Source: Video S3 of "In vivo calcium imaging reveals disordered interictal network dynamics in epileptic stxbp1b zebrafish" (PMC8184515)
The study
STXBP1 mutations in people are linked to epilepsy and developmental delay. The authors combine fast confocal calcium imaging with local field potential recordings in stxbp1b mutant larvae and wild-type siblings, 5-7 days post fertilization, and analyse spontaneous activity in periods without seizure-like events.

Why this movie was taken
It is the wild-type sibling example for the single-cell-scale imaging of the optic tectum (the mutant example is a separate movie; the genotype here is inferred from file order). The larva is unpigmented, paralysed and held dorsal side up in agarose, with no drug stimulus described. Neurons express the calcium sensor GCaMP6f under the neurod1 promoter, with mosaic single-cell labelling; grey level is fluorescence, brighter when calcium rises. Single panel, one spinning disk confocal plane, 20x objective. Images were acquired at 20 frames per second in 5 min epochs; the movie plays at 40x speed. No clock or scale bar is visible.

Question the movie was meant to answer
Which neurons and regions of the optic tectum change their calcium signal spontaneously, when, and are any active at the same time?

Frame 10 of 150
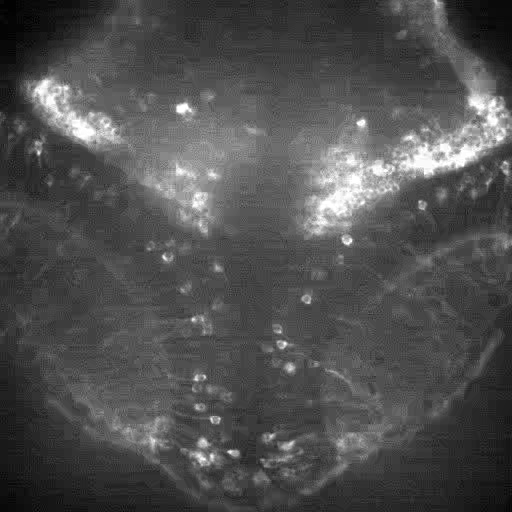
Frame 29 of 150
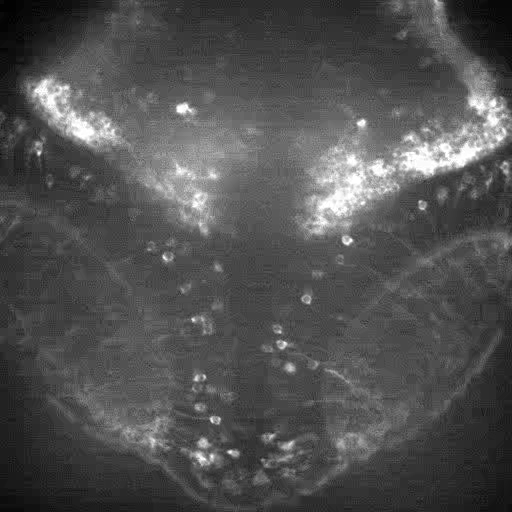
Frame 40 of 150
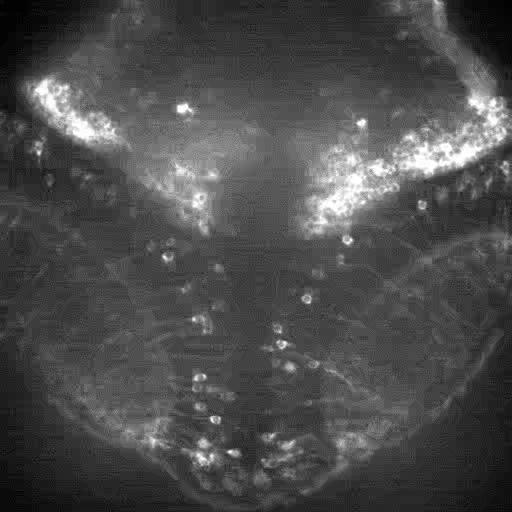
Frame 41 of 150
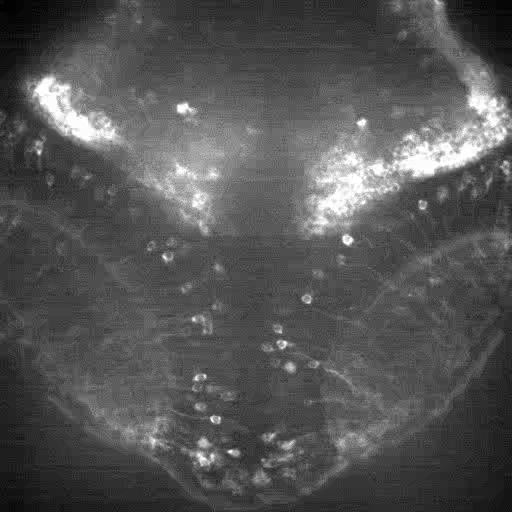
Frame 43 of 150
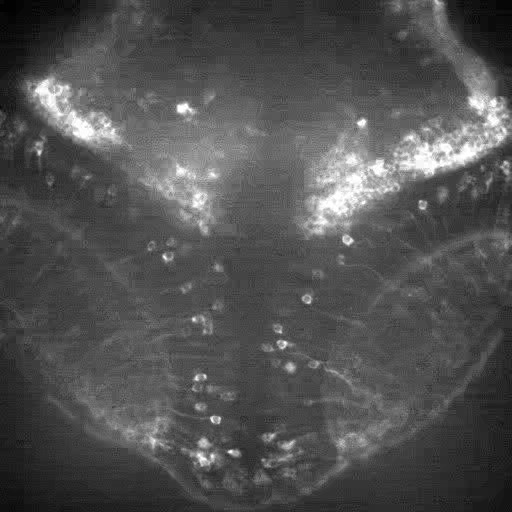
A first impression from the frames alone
Tectal neuropil lights in two successive patches stepping from the cerebellar end toward the front, followed by a soma in the same lobe. The notes record a patch about 35% above rest in frame 31. A separate patch farther forward follows in frame 32, at about 25%, when the first is already dark, and a periventricular soma peaks about 40% up in frame 33. The granule layer shows no comparable rise. From other work, retinal azimuth maps along this axis and stage III-like retinal waves belong to earlier development, so a stepping event at 5-7 dpf with no described stimulus is unusual. It could be late spontaneous retinal drive, an uncontrolled visual cue, or activity passing between neighbouring tectal assemblies. Propagation is inference, because only one image is shown every 2 s and two independent patches could give the same order.

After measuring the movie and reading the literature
Two brief tectal patches, probably not a wave
In one resting, presumed normal fish larva, two small areas on one side of the visual midbrain lit up about two seconds apart; they look like two separate examples of the brief local flashes the authors already describe as common, although one event cannot rule out a link between them.

The decisive test, a distance-time plot at 20 Hz, cannot be run: this file shows one image about every 2 s. The event also occurs once. What follows is about one two-patch event in one fish.

The tectum of a larval zebrafish is rarely silent. Small pieces of its neuropil, where retinal axons meet tectal dendrites, light up briefly without any stimulus. The question was whether frames 30-34 show something more: activity stepping along the tectal map.

The pixels support the description. A patch at the left edge rises to 0.44 above rest in frame 31 and is gone in frame 32, when a second patch about 77 pixels farther forward reaches 0.27; it has gone by frame 33. Both exceed twenty times the noise, and the opposite lobe does not change. One periventricular cell peaks in frame 33, but it is already rising in frame 31, with the first patch. It belongs to the episode rather than ending it.

Movement is not supported. The mutant movie at the same scale has six large patch onsets and no pair in successive frames of one lobe. In the wild-type mesoscale movie, 9 of 11 multi-frame events stay within 2 pixels, and same-lobe pairs within two seconds are no more common than shuffling predicts (4 against 3.7). 

Some results point the other way. In the mutant mesoscale movie only 5 of 11 events stay in place, and some spread. One wild-type mesoscale event is followed two seconds later by neighbouring patches, stepping away from the front. And with only two large patches in this movie, adjacent timing in one lobe has a chance of about 0.7%, estimated after the fact. Loose coupling therefore remains possible.

The strongest evidence is printed. Figure 7B, turned by 180 degrees, is this fish. Both patches are in it, within about 12 pixels of their measured places, as separate islands with dark neuropil between. A third island there never appears in the movie, so the figure drew on images that the movie skips. A bright front should have left a trail. That the figure used this same epoch at full rate is inferred.

A retinal wave fits poorly: reported waves occur at about 2.5-3.5 days and start preferentially at the anterior end. Spontaneous assemblies persisting without the eyes are an ordinary alternative, untested here.

The paper calls brief local coactivations ubiquitous in wild-type larvae and plots these two. What remains unreported is only their order, which one event cannot turn into a finding.

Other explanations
Coupled neighbouring assemblies, one leading to the next without lighting the gap: about 15%. For: close timing, soma rising with P1, one WT mesoscale case of a neighbouring patch 2 s later. Against: 0 same-lobe successive-frame pairs among 6 mutant 20x onsets; mesoscale pair counts at chance; mixed direction.
Continuous front, including a late retinal wave: about 6%. For: implied 25 um/s is near the 22.6 um/s reported in the retina, though retina and tectum distances are not interchangeable; some mutant events spread. Against: dark gap in Fig. 7B; retinal waves were seen at about 2.5-3.5 dpf, and tectal waves start preferentially at the anterior end, opposite to this order. 
Visual cue or light change: about 3%. Against: none described, first 5 s after laser onset discarded, no change in the other lobe. A small one-sided cue cannot be excluded.
Codec, drift or display artefact: about 1%. Against: z 22-31, and both patches stand in Fig. 7B.

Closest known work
Nearest: PMC8184515 (source, opened). Same fish, same two patches plotted in Fig. 7B, same class of event counted as cascades. Left as new: only their 2 s order and the soma in the same episode, n=1.
PMC5025778 (opened, passages): calcium waves sweep tectal neuropil at 3 dpf with retinal waves, preferentially from the anterior end; younger, continuous, opposite preferred start.
PMC6021757 (review, opened, passages): compact spontaneous tectal assemblies tiled front to back, persisting after eye removal; somata rather than neuropil.
PMC8075578 (opened, passages): spontaneous assemblies in the dark at 4-15 dpf, clustered along the front-back axis; no neuropil step in the passages read.
PMC6424556 (opened, passages): same line and laboratory, convulsant drugs.
PMC6161857 (abstract opening only): assemblies without afferent input.

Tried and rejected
A first mesoscale clustering test gave p=0.009 and below 0.001, but counted flicker blobs outside the fish; with a tissue mask it fell to p=0.50 and 0.20. In mmc2 some onsets there are one growing patch counted more than once, so its pair count is inflated.
The dip in the movie's own maximum between P1 and P2 was dropped as evidence: images 2 s apart could miss a front. 
Global brightness was rejected as the cause: the patches survive normalisation. 
The soma could not be matched to a row of the Fig. 7A raster; posterior cells active at frames 28-29 match its dots at about 56-60 s only roughly.

